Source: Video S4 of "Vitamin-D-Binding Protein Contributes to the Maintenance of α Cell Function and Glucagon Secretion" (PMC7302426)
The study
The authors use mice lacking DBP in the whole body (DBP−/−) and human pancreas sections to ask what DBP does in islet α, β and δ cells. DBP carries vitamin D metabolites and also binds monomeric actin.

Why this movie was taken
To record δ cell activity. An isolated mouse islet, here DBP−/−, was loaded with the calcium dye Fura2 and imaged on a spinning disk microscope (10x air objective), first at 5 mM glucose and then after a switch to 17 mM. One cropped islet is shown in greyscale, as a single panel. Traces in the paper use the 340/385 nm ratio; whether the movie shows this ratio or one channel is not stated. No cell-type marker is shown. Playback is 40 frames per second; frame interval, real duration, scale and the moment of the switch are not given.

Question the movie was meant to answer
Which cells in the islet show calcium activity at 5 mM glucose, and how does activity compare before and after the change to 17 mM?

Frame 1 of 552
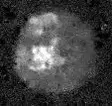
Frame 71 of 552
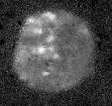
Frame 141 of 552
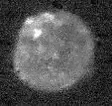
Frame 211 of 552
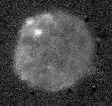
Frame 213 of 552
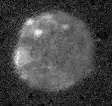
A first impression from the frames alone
The group that launches the first response is already slightly raised at 5 mM and later rises ahead of several pulses. Seen: this rim patch is mildly brighter than the quiet tissue at 1, 142, 189 and 205, with a fairly sharp inner border. It is the multicellular group that fires at 213. The same place is raised again while most tissue rests at 393, 453, 488-497 and 551, and pulses follow the first three at 405, 454 and 499. The notes call these 'edge groups' without linking them to the 213 site. Known: other work finds that first responders and later oscillation leaders are usually different cells (PMC9506623). Inference: one low-threshold β-cell group may both start the response and approach threshold early before later pulses. Against this, the lower mantle rises in the same frame interval as the flank at 405 and 454, so the group may be early without driving anything.

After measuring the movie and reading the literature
First-responding islet patch stays partly on between pulses
In one islet, the rim patch that answers high glucose first does not reliably start the later calcium pulses, but in the last four of six rests between pulses its calcium stays higher above its own starting level than anywhere else on the rim.

The claim that this patch leads later pulses came out negative. By a fixed rise it is among the earliest tenth of regions in 0 of 5 later pulses, or 1 of 5 at a lower threshold, although an implanted half-frame lead is detected. The lower mantle is early more consistently. A fractional measure makes the patch early at three pulses; clipping at the display ceiling reproduces much of that, least well at 454. Whether the patch drives anything, and what cells it contains, is untested: that needs a marker, a coupling measurement and ablation.

What is there is the first response. After the glucose step the islet dips, and one left-rim patch turns upward at frame 212, before all 115 rim regions compared. A small second spot follows at 213. At 5 mM the patch is only mildly bright, near the 80th percentile of the rim, so fixed brightness differences suffice.

Later the same site stays up while the tissue rests. Against its own 5 mM level it ranks 58th and 11th of 116 on the rim in the first two rests, then first in the remaining four. The islet edge moves outward about 2.5 px during the movie. Registration leaves the whole patch first in those four rests, but its inner pixels rank 1, 8, 1 and 5, so motion contributes and some drift remains possible.

The patch sometimes brightens while its neighbours fade. A uniform test shows this is exceptional in only one of five rests, before 499 (rank 3 of 247). Before 405, 26 other regions climbed at least 15 levels. I therefore no longer claim repeated independent firing.

In the wild-type islet, the earliest tenth of tissue overlaps the highest-trough tenth by 0.71 against 0.10 by chance, and its two early blobs lie at the 94th and 81st percentiles; partial rho is about 0.6. Amplitude and near-saturation weaken this. In the null islet the general relation is modest, and the second early spot was low in four of six rests. Two islets cannot speak to DBP.

The best reading is a rim group with a low threshold that later resets poorly. It fits first responders as peripheral, excitable, less coupled cells that are not later leaders (PMC9506623), and shifting peripheral wave origins (PMC11820133). Overlap of first responders with most active cells is reported at 8 mM but not 12 mM, for fast oscillations (PMC10027448). What remains new is the raised trough at 17 mM. The source paper's text, Fig. 3 and searched supplements do not show it.

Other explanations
1) Launcher or pacemaker of later pulses: about 5%. Early tenth in 0 of 5 (+20) or 1 of 5 (+12); lower mantle earlier. For: early at 405 and 454 by the fractional measure.
2) Static brightness or dye loading: likely enough for the 5 mM part; about 10% for the late part. Own-baseline rise grows from 33 to 89 levels.
3) Edge motion, focus drift or local calcium-clearance failure: about 25%. For: 2.5 px outward edge motion, inner-pixel rank falls to 8 of 116 at 440-453, nearly monotonic growth, rising background (24 to 75). Against: whole-patch rank 1 in four rests after registration; inner pixels still rank 1 at 385-404 and 488-498. Focus itself cannot be tested in one plane.
4) Non-β (δ/α) cluster: about 10%. Joins the islet-wide pulses and shows no 5 mM spiking; α cells should be silent at 17 mM; no marker.
5) Clipping: accounts for much of the apparent fractional-onset lead, not for troughs near 180-220.

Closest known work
PMC9506623 (opened), the nearest: first responders are peripheral, excitable, less coupled, with more first-phase calcium, and differ from second-phase leaders. Differs: they were slightly ahead on average in phase two; raised troughs are not described in the passages read.
PMC10027448 (opened): first responders overlap somewhat with the most active cells at 8 mM, not 12 mM; fast oscillations, filtered and binarised, so slow trough elevation is removed.
PMC11820133 (opened): slow-wave leaders are peripheral and change between oscillations; the periphery is least synchronised.
PMC11820101, PMC13124488: abstracts only, not opened.
Left as new: one contiguous first-responding patch followed into slow-oscillation rests at 17 mM, with troughs that rise relative to the rest of the rim.

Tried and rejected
Consistent lead at thresholds 12-35. Fractional onset, mostly matched by simulated clipping except weakly at 454. Ramp before each pulse: mixed. Repeated solitary firing as a distinctive property: uniform test makes it exceptional in 1 of 5 rests only. Second early spot as a further case: high in only 2 of 6 rests. 5 mM level as predictor: rho 0.50 in the null islet, -0.09 in wild type. Frame-213 rise as islet-wide predictor: no consistent relation. A check failed on syntax and was rerun as a check.

